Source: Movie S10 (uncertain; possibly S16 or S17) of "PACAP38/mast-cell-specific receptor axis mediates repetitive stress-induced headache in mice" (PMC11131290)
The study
The authors test whether the neuropeptide PACAP38 and the mast cell receptor MrgprB2 play a part in headache-like behaviour in male mice after repeated restraint stress. They image the exposed, intact trigeminal ganglion (TG) of living, anaesthetised mice.

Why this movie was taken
It belongs to a set comparing TG neuron activity between treatment groups. Almost all primary sensory neurons express the calcium sensor GCaMP3 (green, brighter when calcium rises). File numbering does not settle the group: unstressed wild-type control (S10), vehicle-injected wild-type (S16) or wild-type given PACAP38 on the dura (S17). In all three the stimulus is capsaicin, injected into facial skin (V1, ophthalmic region) after four baseline imaging cycles, through a needle already in place. Single panel, 5x objective; the paper gives about 4.5 to 8.79 s per frame, but how the 200 file frames map onto this is unclear. No clock, scale bar or stimulus mark is visible in the supplied frames.

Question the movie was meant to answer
Does calcium change in TG neurons during the recording, in which cells, when, and in how many?

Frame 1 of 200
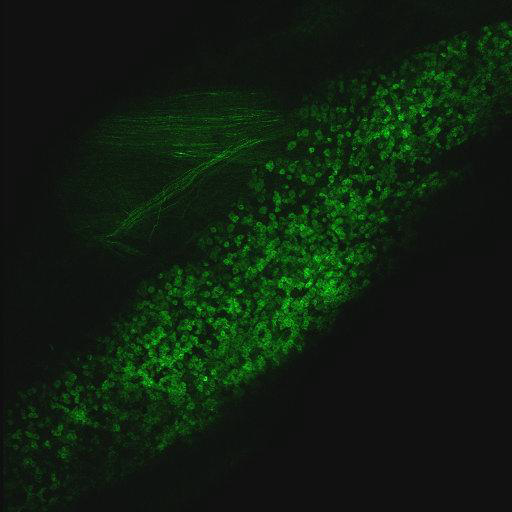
The trigeminal ganglion holds the cell bodies of the neurons that sense the face and the dura, here seen as a dense band of hundreds of somata with axon bundles beside it. Each neuron is pseudounipolar: one axon branch reaches skin or meninges and the other enters the brainstem. Many somata appear as rings because GCaMP3 is largely kept out of the nucleus, leaving a cytoplasmic shell. The fascicles running off to one side are sensory axons; whether they belong to a peripheral division or the central root cannot be told here.

Spikes that reach the ganglion open voltage-gated calcium channels in the soma, so a brightening cell reports its own activation, at a distance from any stimulus. If capsaicin is given in this recording, it should open TRPV1 on nociceptor endings in the forehead skin, and only neurons that innervate that skin and express TRPV1 should respond directly. Nothing in the frame marks a stimulus, so firing without one (spontaneous activity) must also be considered.

The ganglion as a population looks at rest: most somata share a modest GCaMP3 signal, which one frame cannot separate into resting calcium and sensor expression. One small soma near the ganglion's outer edge stands out, perhaps spontaneously active, perhaps just expressing more sensor.

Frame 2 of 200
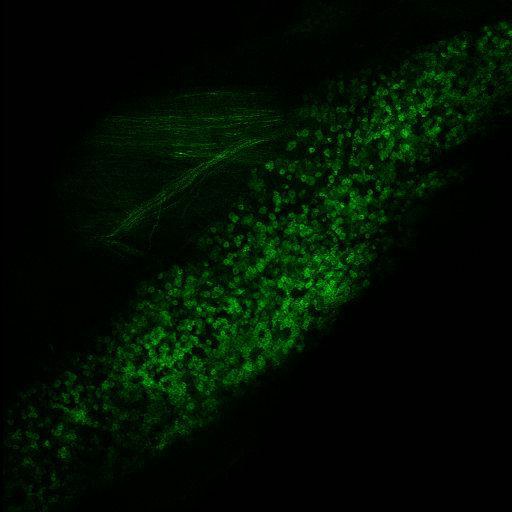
The ganglion population is still at rest, and the same somata keep their modest GCaMP3 signal. One cell has changed: the small soma that stood out near the outer edge falls back to its neighbours' level within a single frame. The whole picture darkens between these frames, tissue-free area included, but this soma loses far more than that shared drop, and it does so without any in-plane movement of the ganglion.

High sensor expression would have persisted, so a brief calcium rise, caught at its end, is the better reading: a few spikes open calcium channels, then pumps and buffers clear the calcium before the next frame. The cytoplasmic rings also look softer in the second frame, so a single fall remains modest evidence until the cell lights again. The axon bundles are unchanged, but GCaMP3 is too slow and these frames too sparse to show single spikes passing along them.

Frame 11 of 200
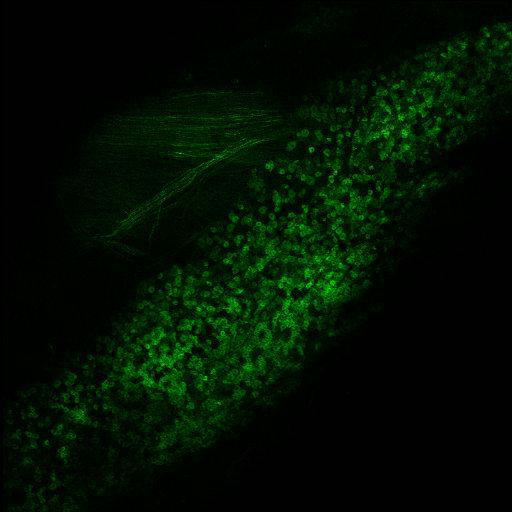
The ganglion neurons show no coordinated calcium response: most somata keep their earlier GCaMP3 level, and the axon bundles are unchanged. Single cells do light. The small soma near the outer margin that was bright in the first frame brightens again at frame 11, at the same place. At frame 5 a second small soma right beside it brightens for one frame, while the first stays dark. Two neighbouring neurons, each firing short bursts and clearing their calcium within a frame, would explain this, and the return of the first cell makes a passing blood cell or particle unlikely for that site.

The largest change is not activity. At frame 11 a diffuse strip of tissue along the outer margin roughly doubles its signal in one step, while the rest of the ganglion barely changes and nothing slides sideways. The ganglion probably tilted or rose slightly, bringing marginal tissue into the optical section. The soma at 11 lights on that same frame, so this particular flash is less certain than the one at 5.

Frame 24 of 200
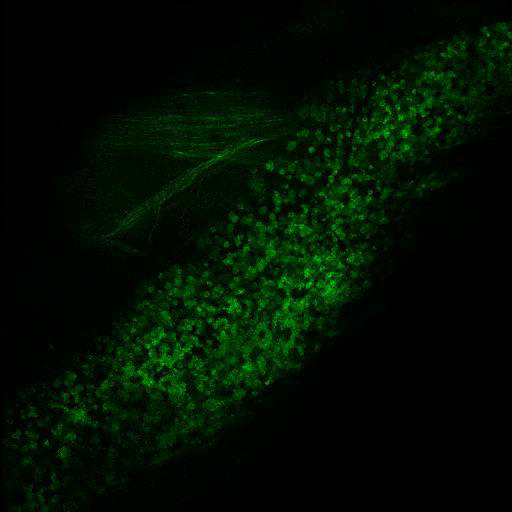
Several single neurons fire briefly while the population stays at baseline: no group of somata rises and holds, and the axon bundles keep the same signal. The two adjacent small somata near the outer margin are active again. The second brightens at frames 12 and 13, and both light together at frame 23 and are dark at 24. Simultaneous firing of neighbours could reflect shared input or coupling, though one coincidence proves little.

A compact site on the large, ring-shaped neuron lights at frame 13 only, and a small soma nearer the axon-bundle side lights at 18 only. A spot at the outer edge is bright at the end. These rises are out of step, so they look like individual bursts of spikes rather than one volley arriving from the skin.

The diffuse marginal strip dims a little while the neighbouring somata hold their level, which supports tissue movement through the optical section rather than recruitment of marginal neurons.

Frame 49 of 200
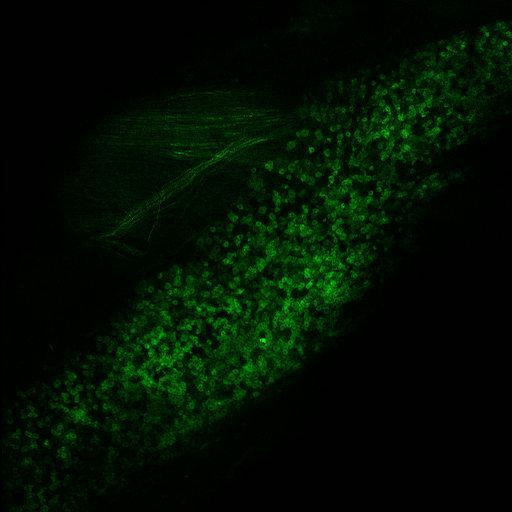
One site fires repeatedly in this interval while most of the ganglion stays at baseline. The compact site on the rim of the large, ring-shaped neuron, the same one that lit at frame 13, brightens at 29, 33, 37 and 49, each time for a single frame and at exactly the same place. The surrounding cytoplasm of the large neuron and the neighbouring somata do not brighten or change sharpness in those frames. That argues against a bright object moving through focus and favours a small neuron, or a small part of a cell, lying against the larger profile, firing short bursts and clearing its calcium between them.

Other cells are active too, each on its own schedule. The adjacent small somata near the outer margin light weakly several times, among them at 27 and 36 for the first and 39 and 44 for the second, and another small soma about four cell diameters away lights at 35. Scattered, unsynchronised bursts fit spontaneous firing better than recruitment by one skin stimulus, but no mark shows whether a stimulus was given.

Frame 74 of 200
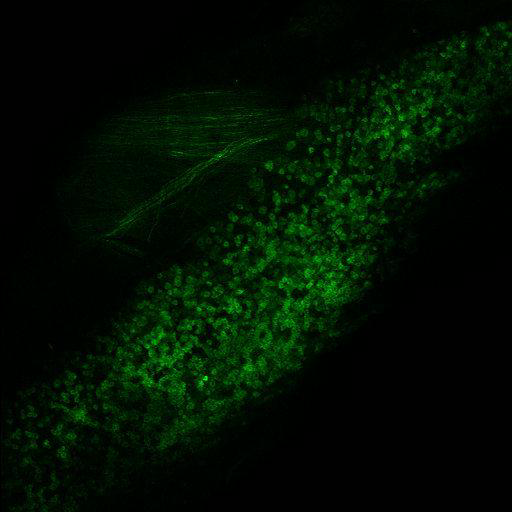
The ganglion neurons still show no shared calcium response: across the dense band GCaMP3 keeps its earlier level. The site on the large ring-shaped neuron falls silent right after frame 49 and stays dark through 74, so its run of bursts has paused.

Other neurons continue. The soma nearer the axon-bundle side that lit at frame 18 lights again at 56. Of the adjacent pair near the outer margin, the second cell brightens at 52, 62 and 65. At 74 both light together: the compact, very bright spot is the first cell of the pair and the dimmer patch beside it is the second, as at frame 23. Each rise is over within about one frame.

Return of the same cells to the same places makes blood cells or particles in capillaries unlikely for these sites. A second clear joint flash of the pair hints that the neighbours sometimes fire together, by shared input or coupling, though each also fires alone. Faint points that appear once at the margin remain unidentified.

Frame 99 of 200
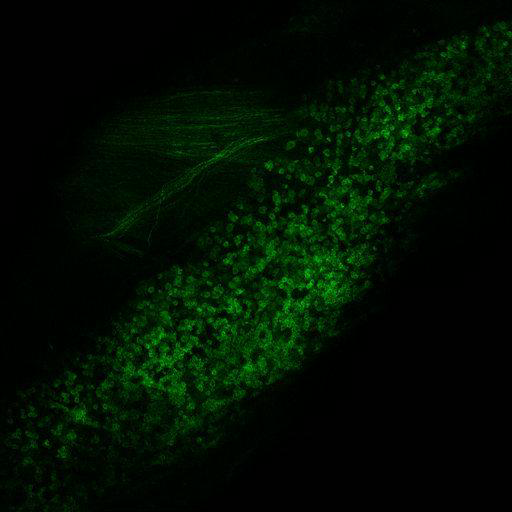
The same few neurons keep firing in brief, separate bursts, while the population stays quiet and the axon bundles keep their signal. The very bright soma of frame 74 is dark at 75 but lights again at 77 at the same place. The soma nearer the axon-bundle side lights at 80, its third burst, and the site on the large ring-shaped neuron, silent since 49, lights once more at 93. Two further spots, at 90 and 96, appear only once and could be anything small and bright.

No cell holds a raised level from one frame to the next. If a frame lasts several seconds, as the methods suggest, a short burst of spikes could raise soma calcium and be cleared within it, so the single-frame form does not rule out neurons.

Halfway through the file there is still no moment at which activity starts or spreads. Bursting was present from the first frames and continues at much the same sparse rate, which fits ongoing spontaneous firing better than a response that began with a stimulus.

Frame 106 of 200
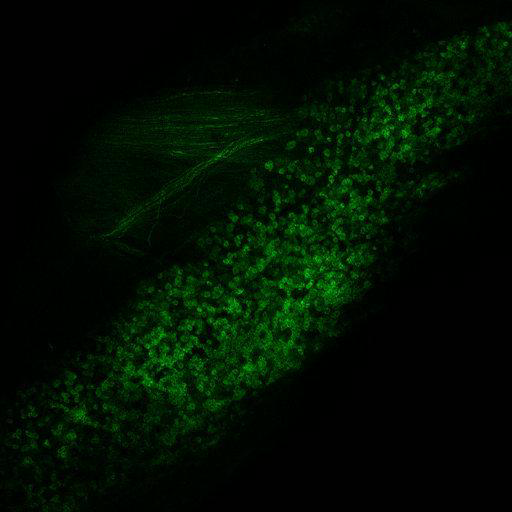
The most active small soma near the outer margin fires again: at frame 101 it gives its strongest flash so far, at the same place as at 23, 74 and 77. It is not bright at 100 and is back to its resting level at 102. Its neighbour, which joined it at 23 and 74, stays dark this time, so the two are separate cells and the joint flashes were not merely light spilling from one to the other.

A strong burst of spikes that opens many calcium channels, followed by clearance within one frame, would explain the change. Cells around it do not alter in brightness or sharpness, which argues against a focus shift, and return to one place argues against a passing particle.

The rest of the population holds its GCaMP3 level, and the axon bundles show no lasting change. This is one more burst in an already active cell, so it says nothing about whether a stimulus has arrived.

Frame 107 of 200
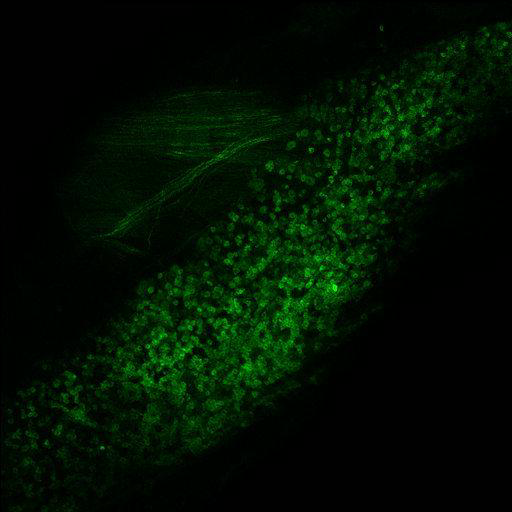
The ganglion has shifted within the optical section. Across the band many somata change brightness and sharpness together in a single frame, and the diffuse strip along the outer margin brightens by about a third, yet nothing slides sideways. A small change in depth or tilt, perhaps from a body movement, changes GCaMP3 brightness without any change in calcium, so the general rise is not recruitment.

Against that background, one soma-sized site toward the outer margin becomes about twice as bright as the frame before. It lies more than ten cell diameters from the neuron that fired at 101, so it is a different site. A burst of spikes in one neuron could do this, and so could a bright cell brought into focus by the shift. Two fainter spots appear at the same moment, one low in the ganglion and one beyond its edge. The spot beyond the edge is not GCaMP3-like, because its light appears more evenly across detection colours than that of the neurons, so it is probably debris or fixed tissue. Movement at injection is possible but unmarked.

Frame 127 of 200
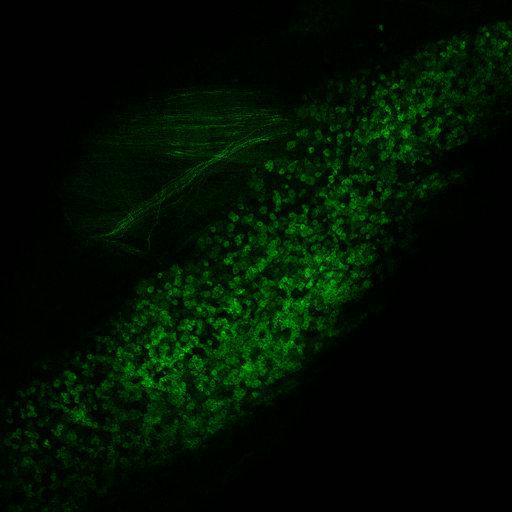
The ganglion settles after the shift with no set of somata left at a higher calcium level; the slightly brighter band and margin persist together, as expected from a change of optical section. The bright soma-sized site of frame 107 is already dark at 108. If it was a neuron, it fired very briefly, but its timing on the shifting frame keeps movement open.

The fainter spot low in the ganglion behaves differently: it stays bright from 107 to 112 and fades over the next few frames. That resembles a longer calcium rise with a decay, although it too began with the shift. A small ring-shaped soma at the outer margin lights at 108 and again at 111, dark in between, so it is probably another neuron firing short bursts.

The earlier active cells continue. The small soma that fired at 101 lights at 120, and the soma nearer the axon-bundle side lights at 126, its fourth burst. Each lasts about one frame and none coincides with the others. The spot beyond the ganglion's edge stays constant, as a fixed, inactive object would.

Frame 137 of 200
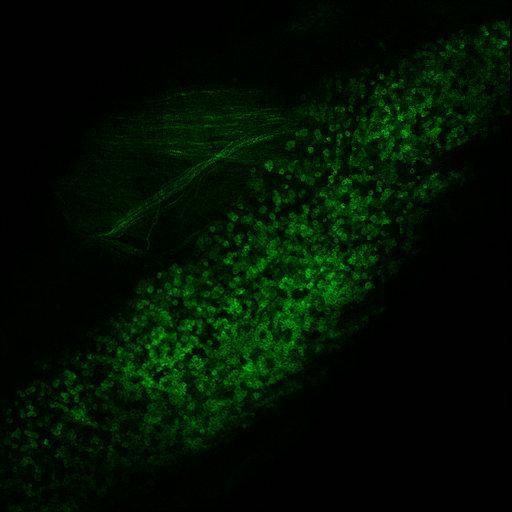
The most active small soma near the outer margin fires twice in quick succession, at frames 129 and 132. It is the cell that lit at 74, 101 and 120. It returns to rest at 130 and again at 133, and its surroundings do not change in brightness or sharpness with the flashes, so a bright object crossing the focal plane is an unlikely explanation. Two short bursts, with calcium cleared between them, fit better, provided each frame lasts long enough for that clearance.

The small ring-shaped soma at the outer margin also flickers weakly between 132 and 137. Across the rest of the band GCaMP3 keeps its level and the axon bundles show no rise, so there is still no shared response.

From about 133 to 137 the outer margin brightens broadly, over many cells at once, and the spot beyond the ganglion's edge has vanished by 132. The tissue has probably shifted gradually in depth again, so this spread of brightness along the margin should not be read as recruited neurons.

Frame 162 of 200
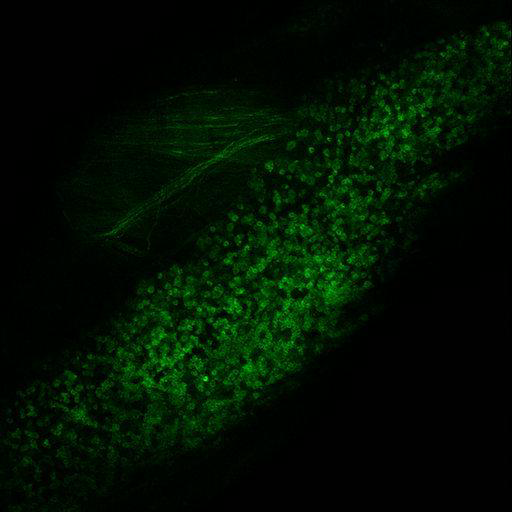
Single neurons go on firing out of step while neighbouring somata hold their GCaMP3 level. The most active small soma near the outer margin lights strongly at frames 153 and 162. In between, at 154, another small soma about four cell diameters away lights for one frame; it last lit at 35. The near-coincidence of 153 and 154 involves two cells, each with its own earlier flash, and one such pairing could be chance.

The ring-shaped soma at the outer margin is also active, bright at 146 and 147, so its calcium stayed raised over two frames. A spot at 140 appears only once and cannot be identified.

Short bursts of spikes, each letting calcium in through voltage-gated channels before pumps and buffers remove it, explain the repeated flashes. A blood cell or particle would not be expected to return to exactly the same place. No set of somata begins a shared rise, and the axon bundles, if anything, dim slightly. The outer marginal strip fades a little, probably as the tissue moves in depth.

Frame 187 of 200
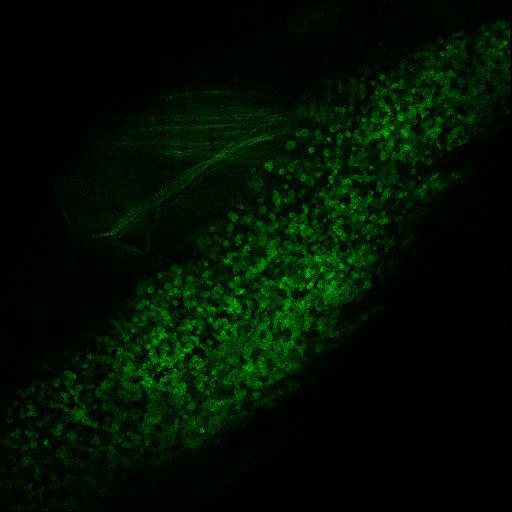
The most active small soma near the outer margin keeps bursting: after frame 162 it is dark at once, then lights at 167, at 183 and, strongly, at 186. At 186 its immediate neighbour brightens with it, as at 23 and 74. At other flashes just as bright the neighbour stays dark, so spill of light does not explain the joint ones. Adjacent neurons may share input or be coupled; in neonatal mouse trigeminal ganglion, correlated pairs were mostly close together, but that activity was reduced in adults (PMC9522796), so this is only a comparison.

The tiny spot at 187, nearer the outer margin, is the ring-shaped soma that has lit before. It also fires at 168 and 169 and more weakly at 175, so it too is a recurrently active cell rather than a chance speck.

The surrounding somata hold their GCaMP3 level, while the marginal strip becomes slightly clearer, probably from tissue movement. Activity remains sparse and confined to cells that were already firing; no new group is recruited.

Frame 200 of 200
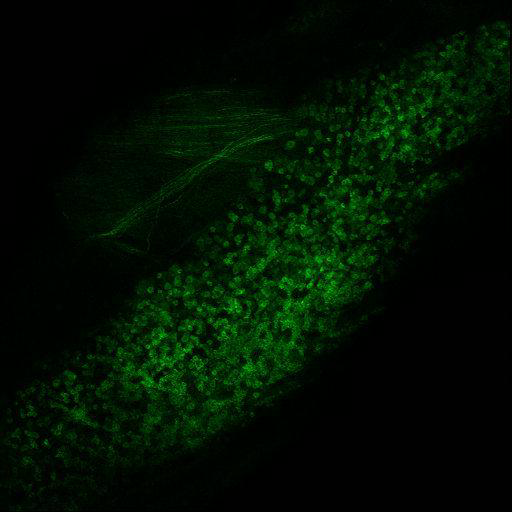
The ganglion ends the recording with its population still quiet: no set of somata rises together or holds a higher GCaMP3 level. The last clear activity is in the ring-shaped soma at the outer margin, which is bright at 187 and 188, dims at 189 and 190, and lights again at 191 and 192 before fading. Two bursts of about two frames each, in a cell that has fired before, fit this well. The most active small soma stays silent after 186.

The axon bundles are about 17% dimmer than at the start, a slow loss that came mostly in the second half while the outer margin brightened. That is the pattern of a ganglion tilting in the optical section, not of axons losing calcium.

Firing was present from the beginning, came from a handful of recurring cells and had no shared onset, so this looks like spontaneous activity. Some of it could still have been evoked, because no stimulus is marked, and sparse firing does not identify the treatment group. Scoring each soma against its own baseline in all groups would be the proper test.

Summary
The trigeminal ganglion gathers the cell bodies of neurons serving the face and dura. Spikes from their endings can raise soma calcium by opening voltage-gated channels, and GCaMP3 reports this rise. Capsaicin, if given, should directly activate only TRPV1 neurons that innervate the injected skin.

The ganglion population stayed at its resting signal from frame 1 to 200. A few small cells fired briefly and repeatedly, each at one fixed place. The most active, a small soma near the outer margin, lit at least 15 times, from frame 1 to 186 (among them 23, 74, 101, 120, 129, 153, 162, 167 and 186). Its immediate neighbour lit about ten times, mostly before 75. A site on the large ring-shaped neuron lit at 13, 29, 33, 37, 49 and 93; a soma nearer the axon-bundle side at 18, 56, 80 and 126; another at 35 and 154. A ring-shaped soma at the outer margin lit at least ten times, mostly after 107. Most flashes lasted one frame. Tissue shifts, clearest at 11 and 107, changed many cells together, and the axon bundles slowly dimmed by about 17%.

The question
Yes, calcium very probably changed, but in few cells: six sites fired more than once, among hundreds of somata. Several other spots lit only once and are not counted. For the four sites tested, the surroundings did not change brightness or sharpness during flashes; return to the same place argues against passing blood cells, and the ring shape of some cells supports neurons. No group of neurons rose and held; sustained rises clustered at tissue shifts, apart from rare single sites. One spot low in the ganglion stayed bright from 107 to 112, but it began with a shift.

Firing was there from the start and had no shared onset. Five related movies opened for comparison each run 15 frames with a caption naming capsaicin or a filament from frame 5; this one runs 200 frames and shows no caption. It is therefore probably a recording of spontaneous activity rather than a capsaicin test, but that is an inference, and the treatment group cannot be identified. In one captioned capsaicin movie only about ten cells rose and in another one did, so a large volley would not be expected in any case.

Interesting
1. The two adjacent small somata lit together at 23, 74 and 186, more often than independent firing would predict, yet each also fired alone (moderate to low confidence). In nerve-injured sensory ganglia, adjacent neurons firing together has been linked to spontaneous pain and to movement of small vessels (PMC12140901). Whether stress or PACAP38 does something similar here is a guess; counting such pairs in all groups, and blocking gap junctions, would test it.

2. The cells flash for about one frame and then return to rest. If a frame lasts several seconds this fits short bursts; captioned filament movies of this set also show single-frame rises. Spikes arriving from the skin or dura, or arising in the soma itself, would look alike. In lumbar ganglia of inflamed mice, lidocaine on the nerve silenced most spontaneous calcium transients (PMC11017743); the same test here, with faster imaging, would separate these origins.

3. A compact fascicle crosses a sheet of parallel axons at an angle, and fine fibres leave it, as frames 106, 137 and 200 show. The crossing is clear; my guess that some fibres form a separate, perhaps dural, branch is weak. Retrograde tracing from dura and forehead skin with different dyes, followed by cleared-tissue imaging, would test it.

